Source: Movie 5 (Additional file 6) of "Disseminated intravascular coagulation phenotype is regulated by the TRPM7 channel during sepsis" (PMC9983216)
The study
The authors use cultured endothelial cells, mice, zebrafish larvae, rats and patient samples to test whether TRPM7 has a role in clotting during endotoxemia. In zebrafish, larvae are injected in the heart with saline or bacterial endotoxin (LPS), and blood flow is filmed about 24 h later.

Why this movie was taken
It is the saline condition (20 nL of 0.9% NaCl, no endotoxin) in a Tg(fli1:eGFP)y1 larva with unmodified trpm7, injected at 4 days post fertilization. Green is eGFP, which in this line labels endothelial cells (vessel walls) and platelets (thrombocytes). Single panel: a confocal view of a segment of the caudal vein above the midgut. The methods state one image every 2 s for 60 s at 5 days post fertilization; this file has only 11 frames, so its real frame interval is uncertain. No clock or scale bar is evident in the first and last frames.

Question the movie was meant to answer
Do green-labelled platelets pass through this vein segment during the recording, and how many?

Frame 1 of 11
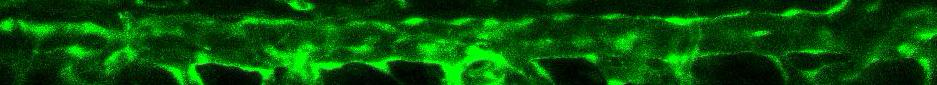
The caudal vein carries blood back toward the heart through a tube lined by endothelial cells. In this larva the fli1 promoter drives eGFP in those cells and in thrombocytes, the nucleated fish counterpart of platelets. Red cells and plasma carry no label, so flow can be judged only from labelled cells that change place. Healthy endothelium normally keeps thrombocytes from sticking, so they travel singly with the blood. In endotoxemia generally, activated endothelium exposes adhesive and procoagulant molecules that favour clotting. The study asks whether the ion channel TRPM7 takes part in this; the saline-injected larva, with normal trpm7, gives the baseline for thrombocyte passage.

Now, about a day after injection according to the methods, the endothelium forms a continuous-looking vessel: a thin wall runs along one side, while brighter endothelial cords on the other branch around unlabelled spaces, probably tissue between connecting vessels. One compact, elongated eGFP-positive body lies in the open lumen, clear of both walls, and is the best candidate for a thrombocyte in transit; a fainter streak lies elsewhere between the walls. The diffuse patches, including the blurred one in the close-up, could instead be endothelial cells of the near or far wall caught in the optical section. No obvious dense plug fills the vein, but one still frame cannot establish flow or a thrombocyte count; displacement in later frames must decide.

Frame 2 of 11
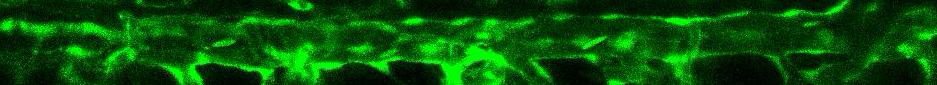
Blood is probably carrying thrombocytes through the vein: four compact, elongated eGFP-positive cells now lie in the lumen, at places where no such sharp body was visible before. The brightest two are the one in the close-up and another well along the vessel; a third lies against the wall formed by the cords and a fourth just inside the thin wall. The sharp body seen in the open lumen one image earlier has gone from its place. The endothelial walls and cords have kept their positions and focus, so a shift of the whole larva does not explain these changes. A cell moving into the optical section from a different depth remains possible, and nothing links the earlier body to any of the four, so neither direction nor speed can be measured.

Fish thrombocytes are often spindle-shaped, but line-by-line scanning also skews a moving cell, so the outline alone does not identify them. All four lean the same way, as did the earlier body, which suits cells skewed while flowing in one common direction. Most diffuse patches between the walls stayed put, which favours endothelium over cells in transit. The four are separate rather than clumped, as expected for unactivated cells; whether any sticks depends on its next position.

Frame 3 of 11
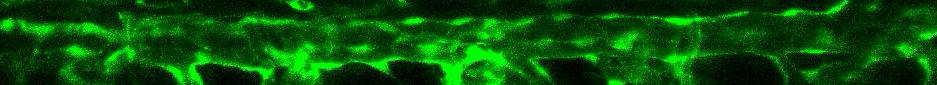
All four candidate thrombocytes have left their places in the lumen within a single frame interval, including the two that lay next to the walls, so none was firmly stuck there. The site in the close-up now holds only faint background, while the endothelium beside it and the small spot next to it remain. That contrast strengthens the reading of blood-borne cells over endothelial cells drifting in and out of focus, although individual cells could have left by changing depth. No matching sharp body appears farther along the vein, so direction and speed still cannot be read.

If venous blood crosses this segment in less time than separates two images, a flowing cell would be caught only once, as seems to happen here. Visible thrombocytes would then be samples of the passing stream, and a count could miss cells that cross between images. Brief, separate appearances fit endothelium that remains non-adhesive, as healthy endothelium generally does by releasing nitric oxide and prostacyclin, neither of which is measured here.

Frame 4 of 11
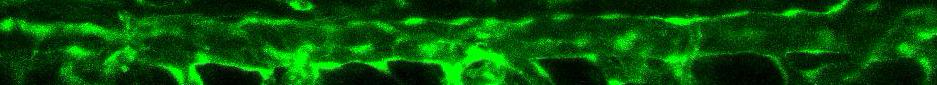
The main lumen again holds no sharp, elongated cell like those that appeared and left, so no thrombocyte is clearly caught in passage and nothing has visibly lodged on the wall. At this low density, an image with no thrombocyte does not mean blood has stopped, because red cells and plasma are unlabelled.

The clearest change is outside the main lumen: a small, rounded eGFP-positive body now sits under an endothelial arch, among the branching cords beside the vein. A second rounded bright spot has appeared at the base of another bright cord, at the edge of the recorded area, where it is harder to judge. The arch itself keeps its place and brightness, so a depth shift that brought part of an endothelial cell into focus is a poor explanation for the first body. It is more likely a thrombocyte in a side vessel, where slower flow, or flow across the section, would leave it rounder and less skewed by scanning. I would not count it as a cell passing along the main vein, and whether it is held under the arch depends on the next image.

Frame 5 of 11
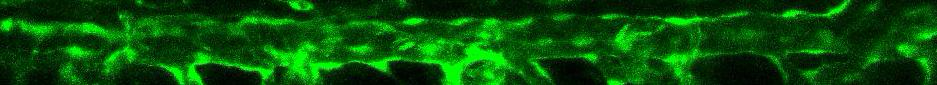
Blood is again probably carrying thrombocytes through the vein, after an image with none clearly caught in the main lumen. In the close-up, a slanted, elongated eGFP-positive body lies in mid-lumen where only faint background was visible before, with a fainter parallel streak beside it. The endothelium on both sides has kept its place, so a cell arriving with the blood explains this better than a shift of the whole vessel. The streak could be a second cell or labelled endothelium already there.

Farther along, a diffuse patch has gained a sharp, steeply slanted edge, and a thin, broken streak runs from beside it toward the thin wall. One or two thrombocytes may be passing there, over and next to stationary endothelium. They lie close together, but neither forms a solid mass.

The rounded body under the arch beside the vein has gone while the arch is unchanged, so it was not held there, and a cell passing through a side vessel is the better reading. The new arrivals support the earlier view that an image without thrombocytes reflects their intermittent passage rather than stopped blood. One image cannot show whether any of them is rolling, sticking or flowing freely, or in which direction.

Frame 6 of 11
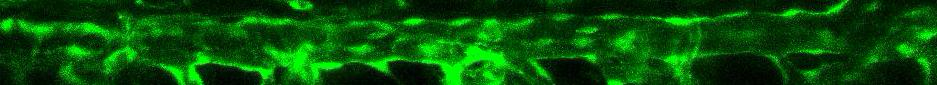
The thrombocyte candidate in mid-lumen has moved on within one frame interval, so blood flow probably carried it away and it did not stick firmly there. The nearby endothelium stays in focus and in place, which makes a vessel-wide focal shift unlikely, though the cell could still have left by changing depth.

A faint patch remains where the weaker parallel streak lay, so I would now attribute at least part of that streak to stationary endothelium and not count it as a second thrombocyte. Farther along, the sharp slanted edge and the broken streak beside it are both gone, leaving the rounded, diffuse patch, which strengthens the idea that thrombocytes briefly overlay labelled endothelium there.

Two new cells have probably arrived. One is a short, sharp streak near the thin wall, close to another diffuse patch and as bright and long as earlier candidates. The other is a slanted body lying under an endothelial stretch of the thin-walled side, not far from where the mid-lumen cell was. They are well apart and the vein shows no growing aggregate, consistent with intermittent passage of separate thrombocytes. Nothing links either one to a cell seen earlier, so direction and speed remain unreadable.

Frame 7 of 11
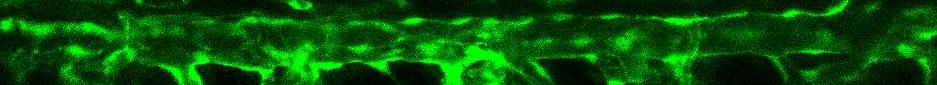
Blood flow has probably carried off two more thrombocytes: the short eGFP-positive streak near the thin wall and the slanted body elsewhere in the lumen are both gone within one interval, while the neighbouring patches and the endothelium on both sides stay in place. A focal shift of the whole vessel is therefore unlikely, though either cell could have left by changing depth. The patch that persists beside the first site is more likely endothelium of the near or far wall, although a stationary thrombocyte cannot be excluded from one label.

One new candidate has appeared: an elongated body lies in the lumen close to the wall formed by the cords, slanted like the earlier cells. It is dimmer than most of them, so it may lie partly outside the optical section. A similar body appeared and left at almost the same place near the start, so this may be a route that cells follow past the cords, although an endothelial edge flickering into focus is possible.

Passing close to the walls without remaining there fits endothelium that is not capturing thrombocytes, but a brief rolling contact could fall between images. No clump has formed, so passage still looks intermittent.

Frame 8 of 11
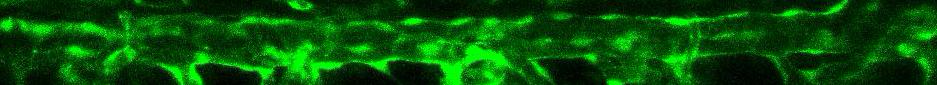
Blood has probably brought another thrombocyte through the vein: a faint, elongated eGFP-positive streak now crosses mid-lumen in the close-up, where only dim background lay before. It is weaker and less sharply bounded than most earlier candidates, as expected if a cell only grazes the optical section. Far along the vessel an even weaker slanted streak lies next to a bright cord; it could be a second cell, but I would not count it securely. The body that lay close to the cord-side wall one interval earlier has gone, so it was not firmly held there.

The walls beside the mid-lumen streak keep their position and thickness. A thin strand crossing the vein next to it has become crisper without moving, so a very local change of focus or brightness is possible, but there is no sign that the whole vessel shifted. The streak also leans the same way as the earlier cells, which favours a cell in the flow over a wall cell coming into view. The next image can test this: a passing thrombocyte should vanish while the strand remains.

The rounded patches between the walls persist, which further favours endothelium over cells in transit. No clump has formed, and direction and speed remain unreadable.

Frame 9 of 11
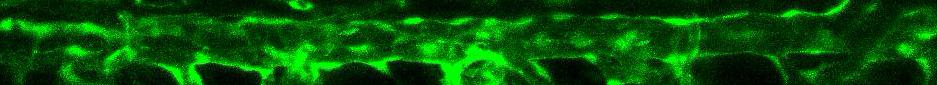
Blood has probably brought two more thrombocytes into the vein. A compact, slanted eGFP-positive body now lies in the lumen just inside the thin wall, where only dim background lay one interval earlier. A brighter patch deeper in the lumen and the wall itself keep nearly the same positions, so a cell arriving explains this better than the whole vessel moving in depth. Its closeness to the wall could mean contact, but only its next position can separate sticking from free passage.

Farther along, a second slanted body abuts the large rounded patch. It extends past the edge of that patch into lumen that was dim before, so it is better read as a separate cell lying beside stationary endothelium than as the patch changing focus. Between these two, a weaker smudge is uncertain.

The faint mid-lumen streak of the previous image has vanished while the thin strand next to it remains, as expected if that streak was a passing thrombocyte. No clump has formed. The candidates lie well apart, and direction and speed remain unreadable.

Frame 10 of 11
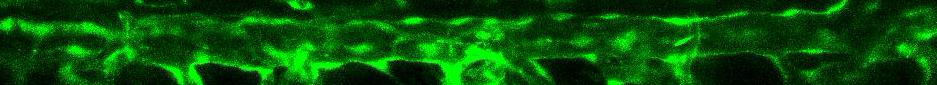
Blood has probably brought another thrombocyte into the vein: a sharp, slanted eGFP-positive body lies in mid-lumen in the close-up, where one interval earlier there was only dim background. A dimmer, blurred body lies directly beside it along the vessel and could be a second cell slightly out of focus. The endothelium on both sides keeps its place and brightness, so arrival with the flow explains this better than a focal shift. The sharp body lies clear of both walls, which argues against adhesion to either one in this plane. It does sit beside a thin strand crossing the vein, so contact with endothelium just above or below remains possible.

Both cells of the previous image have gone from their places, the one near the thin wall and the one abutting the large patch, so neither stuck firmly. Either could be the cell now in mid-lumen, carried along, but nothing links them, and counting them separately is an assumption. The large patch is left with its usual rounded, diffuse outline, consistent with stationary endothelium that a cell had briefly passed. No clump has formed.

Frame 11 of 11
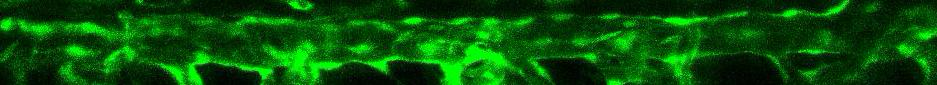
Blood has probably carried off the sharp mid-lumen thrombocyte: its site is now empty, so it was not firmly stuck. The strand beside it and the walls have kept their positions, so a depth shift is not needed to explain the loss. Just next to that site, however, where a dim body lay before, a slanted body is now somewhat brighter and clearer. It could be a newly arrived cell, or the dim one lingering or moving slowly; it is the one place where label near the same spot persists across an interval.

Farther along the vein, a long, slanted eGFP-positive streak has appeared beside a persistent diffuse patch, with a small oval body nearer the thin wall. Both are probably thrombocytes, the streak stretched by motion during scanning, though its length also suits a thin endothelial process coming into focus. Weaker streaks elsewhere are uncertain. With no later frame, none can be tested for departure or adhesion.

Across the recording I count about 18 reasonable thrombocyte appearances in the main lumen, plus two rounded bodies among the side cords and several weaker ones. These are not necessarily different cells, and faster ones may have been missed. The saline-injected larva thus probably has continuing, intermittent passage without visible clumping. Direction, speed and TRPM7's role cannot be judged from this movie alone.

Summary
Venous blood returns toward the heart through a tube of fli1:eGFP endothelium, carrying labelled thrombocytes among unlabelled red cells and plasma. Healthy endothelium generally resists thrombocyte adhesion; this saline-injected larva provides the baseline. Times are nominal: at 2 s per image, the 11 frames span 0–20 s, but the real interval is uncertain.

The walls, cords and crossing strand kept their positions and focus while compact bodies came and went in the lumen. One body was present in frame 1 (0 s), four in frame 2 (2 s), and none clearly in frames 3 and 4 (4 and 6 s). Three followed in frame 5 (8 s), two in frame 6 (10 s), one each in frames 7 and 8 (12 and 14 s), two in frame 9 (16 s), one in frame 10 (18 s) and three in frame 11 (20 s). Each of the 15 seen before the last frame had left its place by the next image, including those beside a wall. Frame 4 also held two rounded bodies among the side cords, both faded to background by frame 5. Passage therefore looked intermittent, with no growing clump. Only beside the frame 10 cell did dim label persist into frame 11, from a lingering or a new cell.

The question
Partly answered. Thrombocytes probably do pass through this segment: I count about 18 clear appearances in the main lumen, none to four per image. The two brightest in frame 2 and the mid-lumen bodies in frames 5 and 10 are strongest; those in frames 7 and 8 are dimmer, the frame 5 overlay and broken streak may be one or two cells, and frame 11 cannot be tested. The rounded bodies of frame 4 and about six weaker streaks are excluded. This counts appearances, not different cells: no cell was tracked between images, fast ones may be missed, and endothelium shares the label. Direction and speed could not be measured.

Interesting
1. Nearly all the elongated bodies lean the same way, wherever they lie in the lumen, and similar bodies in a saline-injected trpm7 crispant larva also share one slant. Line-by-line scanning of cells flowing in one direction would do this, so the slant may itself record one-way flow. Confidence is moderate. Knowing the scan order, line time and pixel size would turn it into a direction and a rough speed.

2. A thin strand crosses the vein at a fixed place throughout, varying only in crispness. It could be an endothelial junction, a crossing vessel, or a pillar. In the caudal vein plexus many transluminal pillars persist to at least 4 days, and their merging often did not split the vessel (PMC10706262). I am fairly sure the strand is real, but unsure of its identity. Z-stacks with a junction marker and a plasma dye would show whether blood flows around it.

3. A rounded body sat under an endothelial arch in frame 4 only, unlike the slanted bodies in the main lumen, while the arch did not change. Slower flow in a side branch, or flow across the section, could leave a thrombocyte less skewed by scanning. Confidence is moderate. The second rounded spot, at the edge of the recorded area, is less secure because that place brightened weakly again later. High-speed imaging of a thrombocyte-specific line such as cd41:GFP, with endothelium in a second label, would separate cells from wall and measure local flow.

